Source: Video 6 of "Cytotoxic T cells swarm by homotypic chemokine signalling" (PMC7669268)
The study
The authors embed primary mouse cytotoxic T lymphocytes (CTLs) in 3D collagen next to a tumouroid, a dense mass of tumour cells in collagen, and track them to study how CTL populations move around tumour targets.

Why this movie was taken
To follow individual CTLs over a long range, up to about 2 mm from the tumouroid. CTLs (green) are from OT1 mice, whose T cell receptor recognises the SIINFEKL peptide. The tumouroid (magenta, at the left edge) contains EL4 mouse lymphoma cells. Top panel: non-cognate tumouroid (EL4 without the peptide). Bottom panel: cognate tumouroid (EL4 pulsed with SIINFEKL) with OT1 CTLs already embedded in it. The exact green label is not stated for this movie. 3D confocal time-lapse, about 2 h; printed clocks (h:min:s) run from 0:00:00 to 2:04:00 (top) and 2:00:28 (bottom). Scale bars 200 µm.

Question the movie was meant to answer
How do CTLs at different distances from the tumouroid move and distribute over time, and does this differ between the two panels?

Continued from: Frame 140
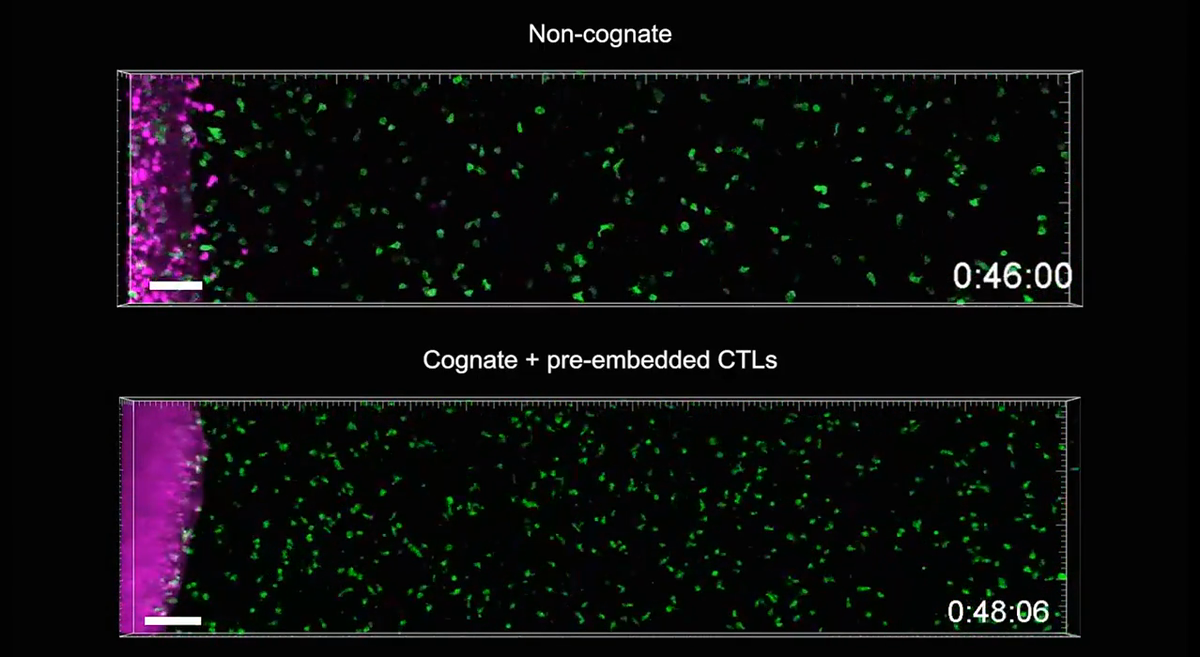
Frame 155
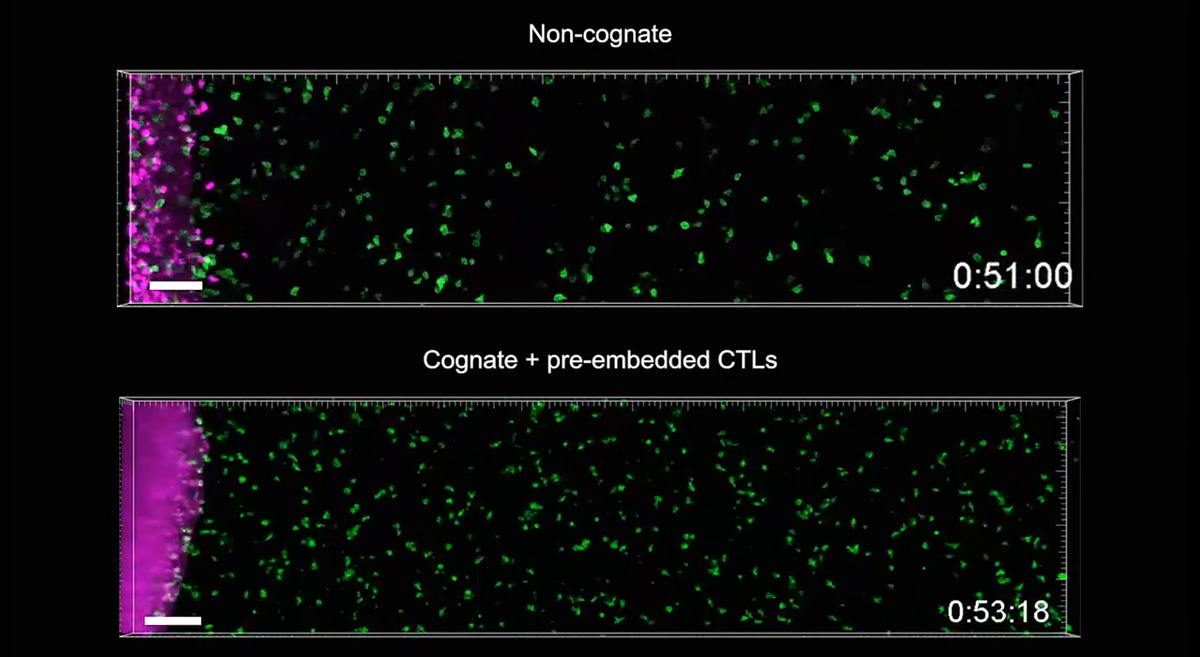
CTLs re-gather at the non-cognate border without antigen, so local crowding there is a recurrent, reversible product of searching. At the lower edge several CTLs accumulate from about 49:30, and some overlap EL4 signal through 51:00, while the outlying EL4 cells persist. Near the upper edge, a few round bodies carry both CTL and EL4 signal through the interval; they could be CTLs held against EL4 cells, overlap in depth, or EL4 cells that took up CTL material. Close association can evidently outlast brief contact even without SIINFEKL.

At the cognate border, CTL foci line more of the upper bulge by 53:18, and there are now about half as many again as at the start. Arrest of recruited CTLs would fit. Farther out, the inward bias still lies mainly at 1.6-2.6 mm; nearer CTLs show little, and only a weak tendency has reached the far end.

In the non-cognate gel, where movement remains undirected, the two halves of the dividing CTL come apart and by 51:00 neither is left at the site, so both daughters have probably resumed crawling.

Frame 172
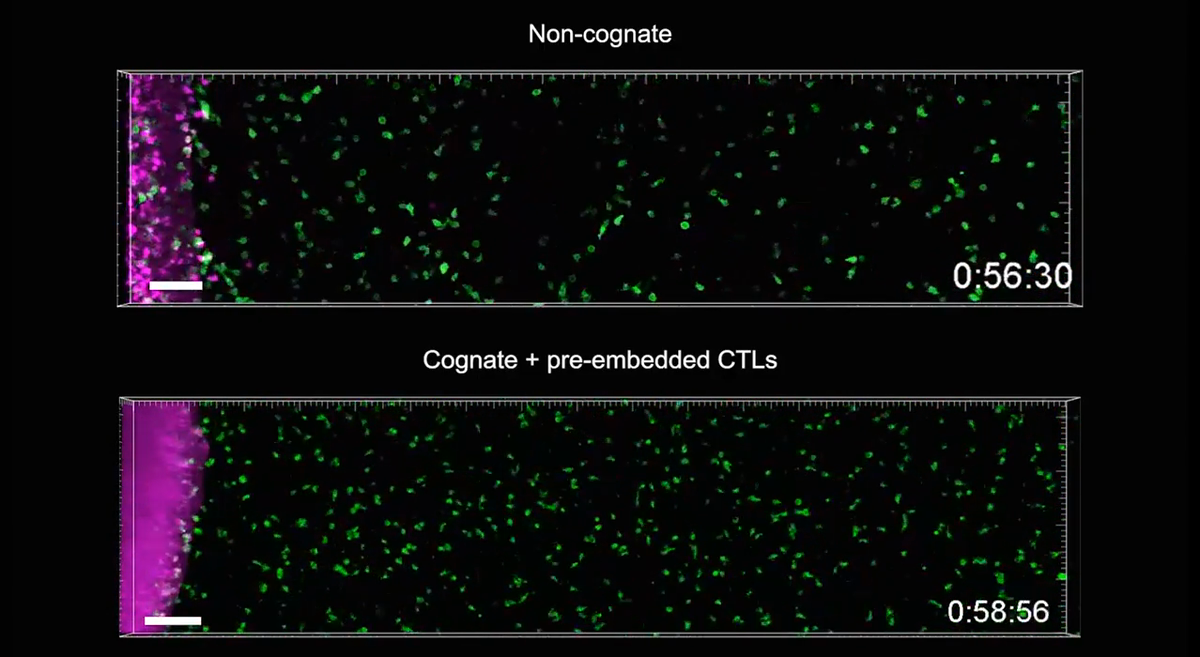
CTLs as far as about 3 mm from the cognate tumouroid are now being drawn inward. The bias is strongest at 1.6-2.6 mm, where some three quarters of moving cells head toward the tumour, and two thirds do so beyond. Near the border direction has faded, and turnover governs: the upper foci seen at 53:18 are mostly faint or gone by 58:56, while the lower ones have increased. Cells may be leaving the upper rim or moving into dense tumour signal where they are masked.

At the non-cognate edge, individual CTLs still arrive by undirected crawling. A bright CTL just outside the upper edge travels tens of micrometres to it, overlapping EL4 signal by about 55:30 and still there at 56:30. Just below, a short column of round bodies bearing both signals stays in place, so some CTL-EL4 associations, or doubly marked EL4 cells, persist without SIINFEKL. Lower down, CTLs keep contacting EL4 signal, with others strung out behind them.

An outlying EL4 cell at mid-edge dims from about 54:30 with no CTL cluster on it, so movement out of the imaged depth is likelier than killing.

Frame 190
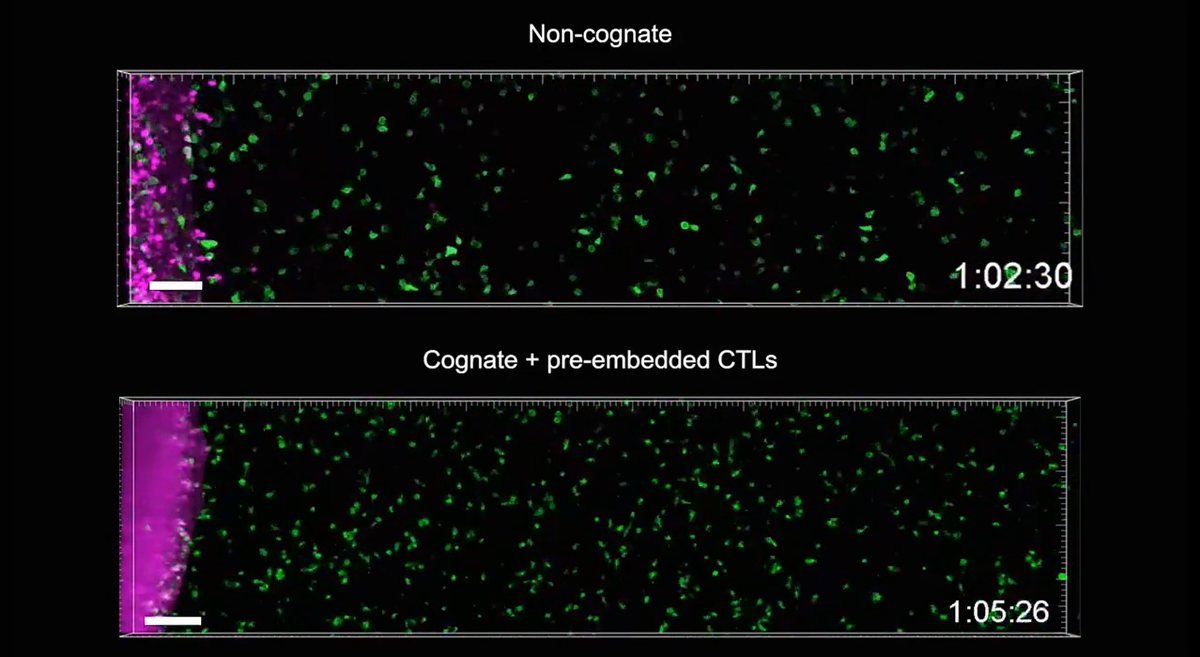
The recruitment wave has reached the far end of the cognate gel: beyond 2.6 mm about three quarters of moving CTLs now head inward, while at 1.6-2.6 mm the bias is weakening and nearer the tumouroid little remains. In about an hour, the signal has thus swept the whole imaged range. At the border, foci persist along the lower edge while only faint ones mark the upper bulge, which fits continued retention or replacement there. A row assembles in the distant half around 1:03:16 and has loosened by 1:05:26, so streaming cells still share paths.

Non-cognate CTLs show two kinds of contact with EL4 cells. The bright CTL that reached the upper edge no longer overlaps EL4 signal at 1:02:30, and the string at the lower edge has largely dispersed, so some encounters are brief. The column of round bodies with both signals just inside the upper edge persists, so others last, or reflect EL4 cells that acquired CTL label. The dimmed mid-edge EL4 cell is bright again, as expected of a shift in depth. CTLs there still move without a shared direction.

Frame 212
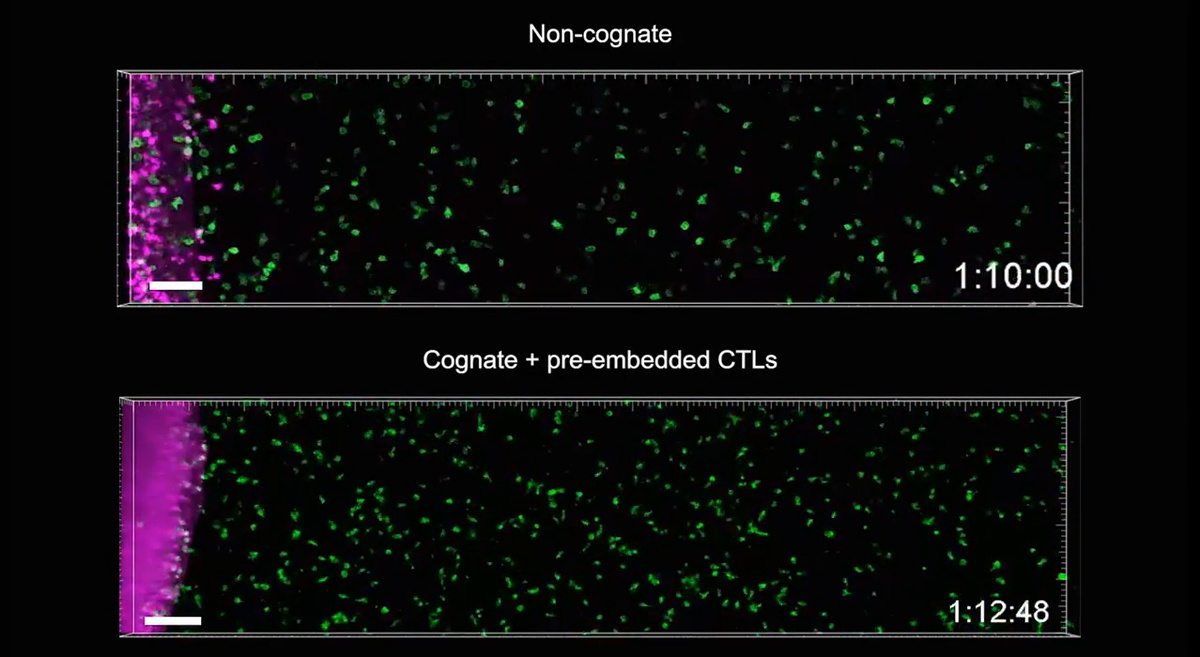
CTLs are again accumulating along the upper bulge of the cognate tumouroid, so the border population is refilling. Only faint foci marked the bulge at 1:05:26, but one brightens by about 1:10:38 and several line the rim by 1:12:48, while lower foci persist. SIINFEKL-triggered arrest of recruited CTLs would fit; embedded CTLs moving outward would look similar. Through the rest of that gel the inward bias is now weak, about 1-2 µm/min, and clearer only toward the far end, and CTLs within about 1 mm crawl at roughly half their early speed. The sweep has passed, leaving a residual drift.

In the non-cognate gel, where CTLs neither slow as much nor share a direction, they still meet EL4 cells: at the lower edge a bright CTL stays close to outlying EL4 cells, and CTL signal overlaps EL4 signal there at 1:10:00. The round bodies bearing both signals remain at the upper edge. Just outside the lower edge, a small group draws together by about 1:05:00 and is looser by 1:08:30. Far from the tumouroid, a bright CTL that had been crawling stops and rounds up by about 1:10:00.

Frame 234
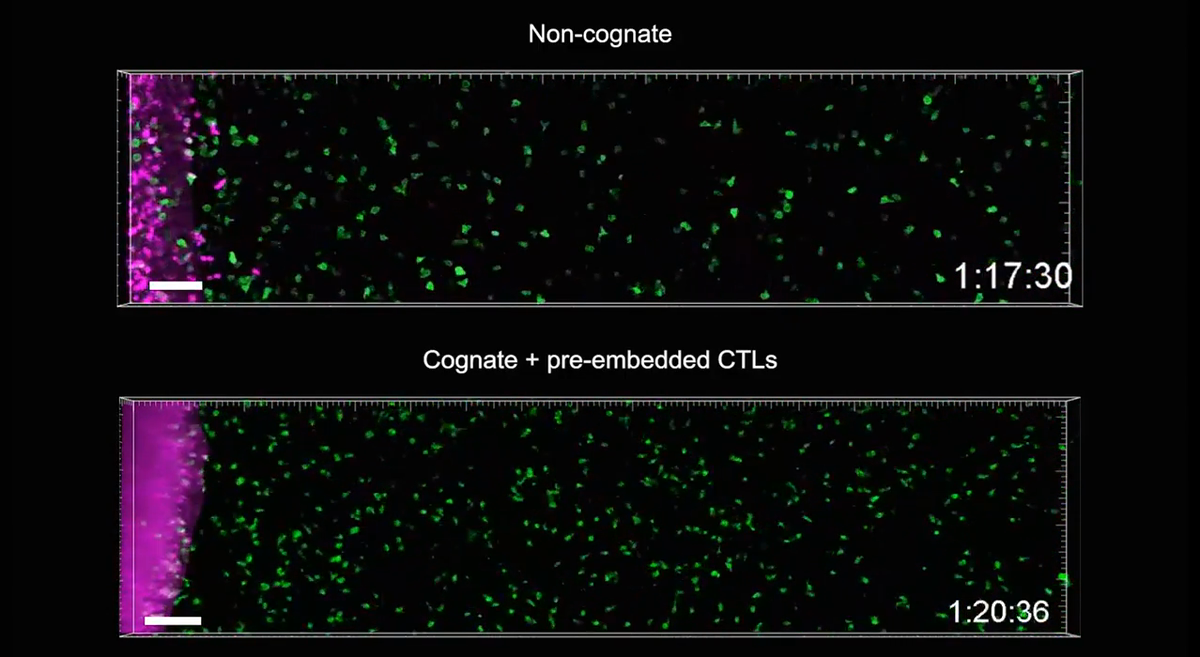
CTLs are now becoming more numerous close to the cognate tumouroid. In the gel 150-400 µm from the border their number rises by about a third by 1:20:36, the first clear gain there, as the stream mobilised earlier arrives or slows. At the border, upper-bulge foci vary and are mostly fainter by 1:20:36 while lower ones persist, and the total stays about half above its start. Antigen-driven arrest may hold some cells, but departure or entry into masking tumour signal could offset new arrivals. A weak inward bias continues beyond 400 µm, strongest at the far end.

The non-cognate gel again gathers CTLs at its edge without SIINFEKL or a shared direction. From about 1:13:30 an EL4 cell becomes visible outside the lower edge, and by 1:17:30 several CTLs lie near it; it remains bright. Another EL4 cell at mid-edge, already bright, shifts and lengthens, so EL4 cells move somewhat themselves and dimming need not mean death. Two round bodies with both signals persist at the upper edge. The rounded CTL farther out stays spherical and still.

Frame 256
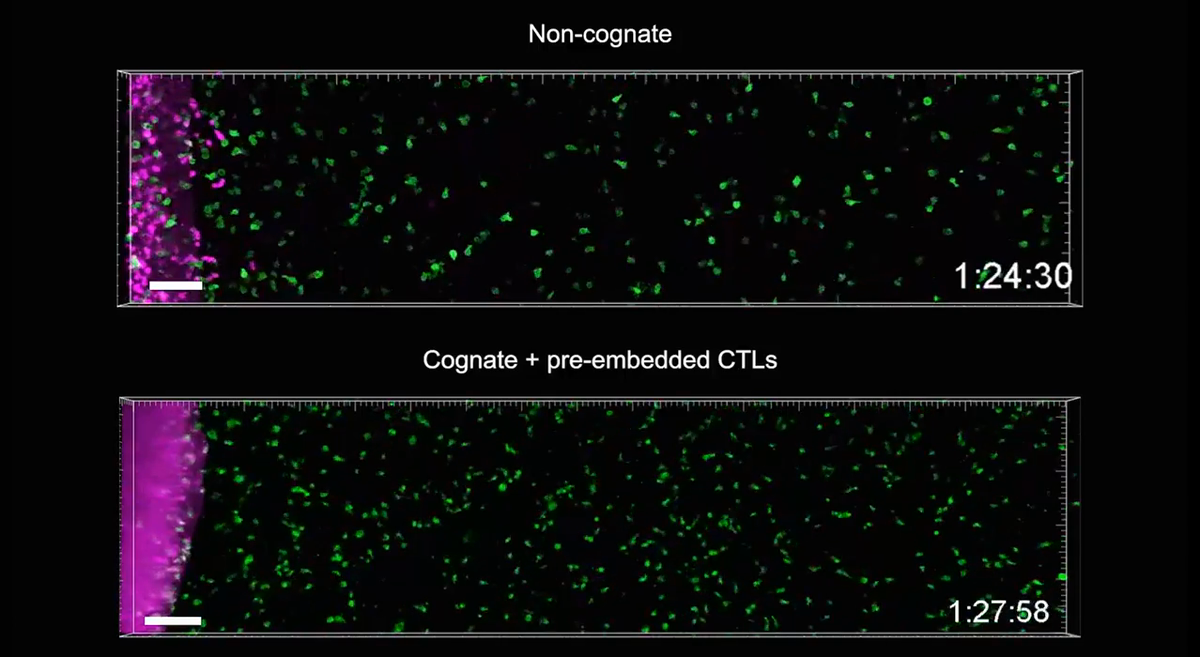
CTLs in the non-cognate gel are now lining up along what are probably shared paths through the collagen. About 1 mm from the tumouroid, neighbours that were loosely scattered at 1:17:30 draw together from about 1:21:00 and form a slanting row nearly 400 µm long by 1:23:00, still recognisable though more spaced at 1:24:30. Nearer the tumour, a second group stretches into a shorter row with a similar slant. Similar orientation favours local collagen alignment over chance meetings alone, although the fibres are not imaged. Neither row holds EL4 signal or reflects a net inward drift.

At the lower non-cognate edge, CTLs remain around the outlying EL4 cell, which is still visible. At the upper edge the round bodies bearing both signals become hard to recognise by 1:24:30, after more than half an hour. The CTL that rounded up far out is still a smooth, stationary sphere.

In the cognate gel, the enrichment within 400 µm of the border is maintained and a slight inward bias remains farther out. Border foci keep changing in brightness: lower ones persist and upper ones show no lasting gain, consistent with turnover or modest retention.

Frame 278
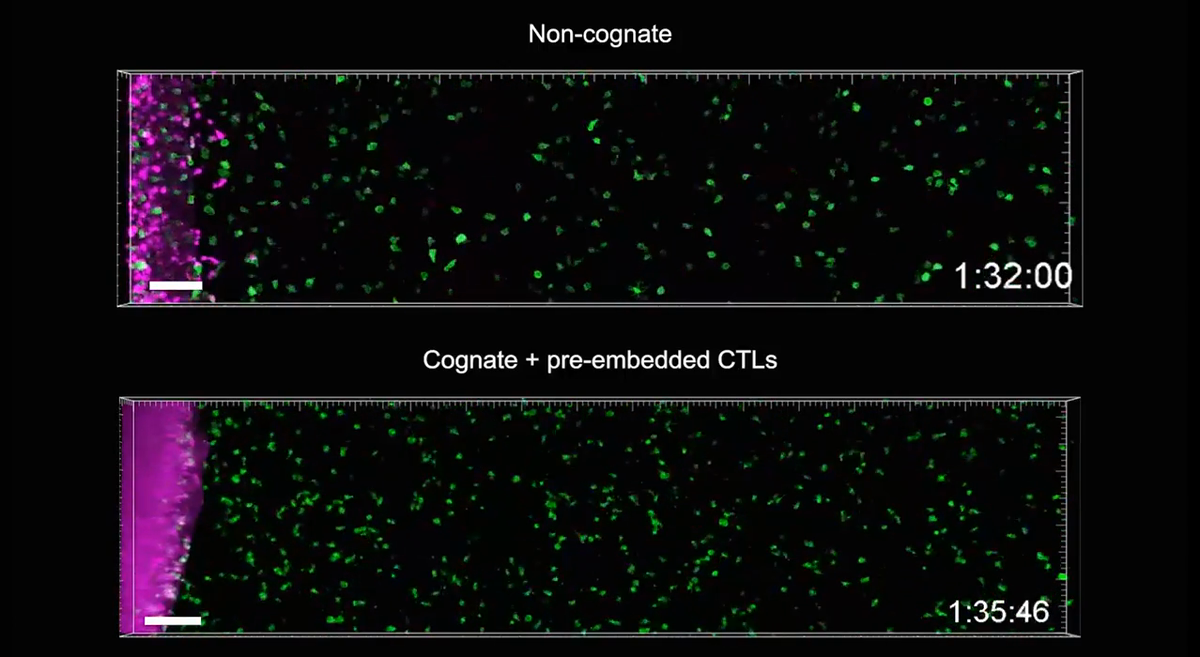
CTLs in the non-cognate gel are dissolving one set of associations while building another, as expected if the cells share paths without binding stably. The two slanting rows seen at 1:24:30 have largely scattered by 1:32:00, so any collagen alignment guides the cells without holding them. Near the far end of that gel, several CTLs converge from about 1:28:00 into a tight group that is still together at 1:32:00. No EL4 signal lies there, so reversible adhesion or chance meetings remain likelier than antigen. The rounded CTL close by stays spherical and still, and has not been drawn into the group.

At the lower non-cognate edge, the nearby CTLs thin out and the outlying EL4 cell dims under overlapping CTL signal. A change in depth could explain the dimming, so it is not evidence of killing.

In the cognate gel, CTLs remain more numerous within 400 µm of the border than at the start, but moving cells there show no inward bias; only those beyond about 1.6 mm still drift in, weakly. CTL foci persist along the lower border while upper ones fluctuate, consistent with turnover or modest retention.

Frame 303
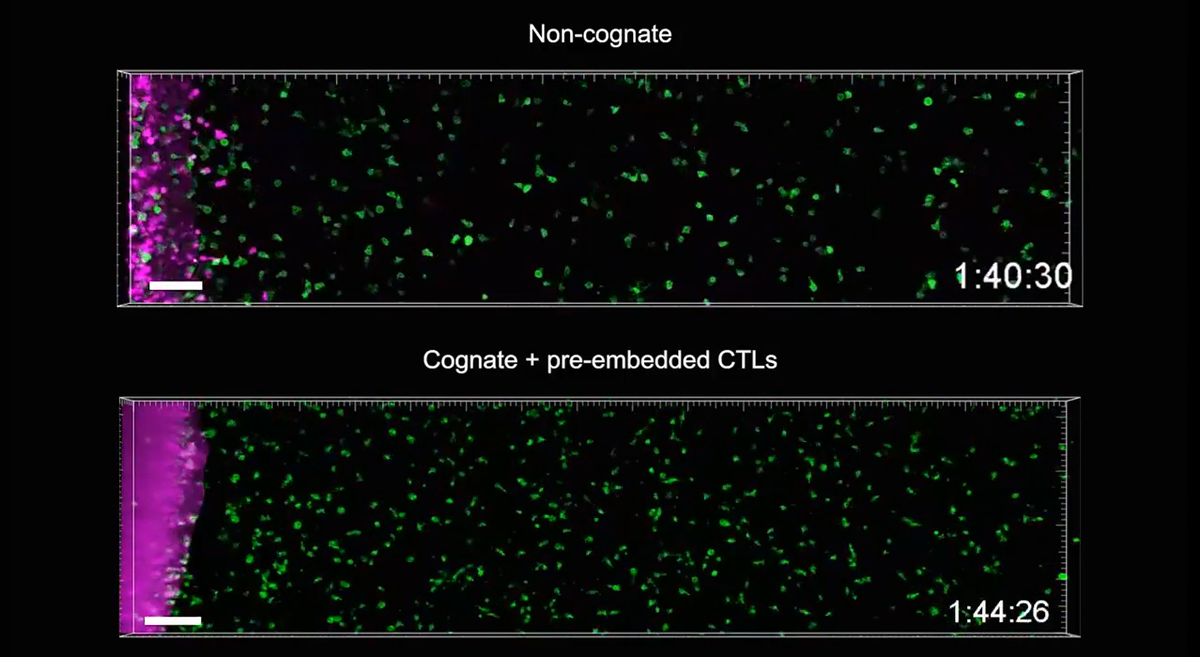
CTLs in the non-cognate gel are releasing another association, which supports reversible contact over stable clustering. The tight group that formed near the far end by 1:32:00 opens out, and by 1:40:30 only a looser set of neighbours remains there. The rounded CTL close by has now been a smooth, stationary sphere for about half an hour, which fits mitotic rounding better than a pause between runs. Nearer the tumour, a bright CTL also stays within about a cell length or two for most of the interval and becomes rounder.

An EL4 cell is again visible outside the lower non-cognate edge, near where one had dimmed by 1:32:00. If it is the same cell, the dimming reflected a change in depth and not killing.

In the cognate gel, a weak inward drift continues beyond about 1.2 mm, while nearer CTLs crawl slowly without net direction and remain more numerous beside the tumouroid than at the start. Lower border foci persist and upper ones stay faint or variable, so antigen-driven arrest and replacement of departing cells both still fit.

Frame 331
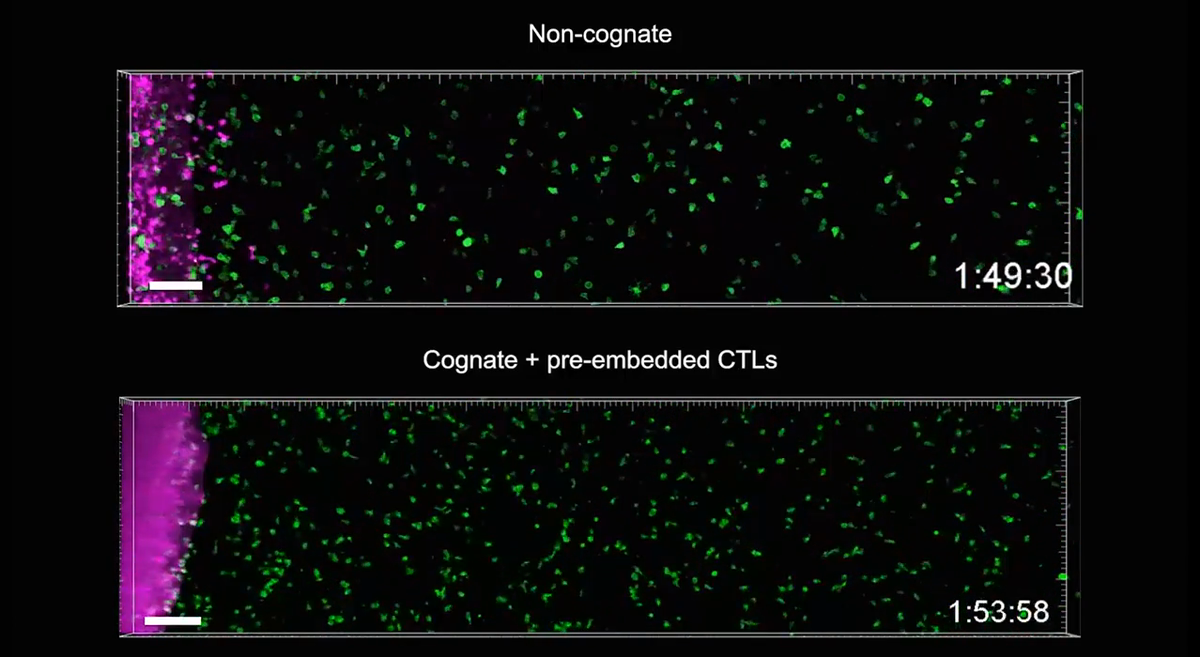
A rounded CTL far from the non-cognate tumouroid divides. After more than half an hour as a still sphere, it becomes oval by about 1:42:30, pinches into two lobes by 1:45:30 and is two adjacent cells by 1:49:30. Its stillness was therefore preparation for division and not death or trapping. A second bright CTL, about 1 mm out, stays large, round and in place; it may be at the same stage, but this is a guess.

Other CTLs there keep meeting and parting without direction: a small group spreads after 1:42:00, and a few draw close again nearby around 1:48:00 and have separated by 1:49:30. CTLs at the lower edge stay close to an outlying EL4 cell that remains visible.

In the cognate gel, CTLs collect about 250-350 µm from the lower border into a loose cluster, part of which forms a short slanting row by 1:53:58; another slanting row lies well beyond. Arrival of recruited cells could feed the near cluster, with collagen paths aligning them. A slight inward drift persists beyond about 0.8 mm. Border foci persist, the lowest somewhat fainter, which fits turnover or masking.

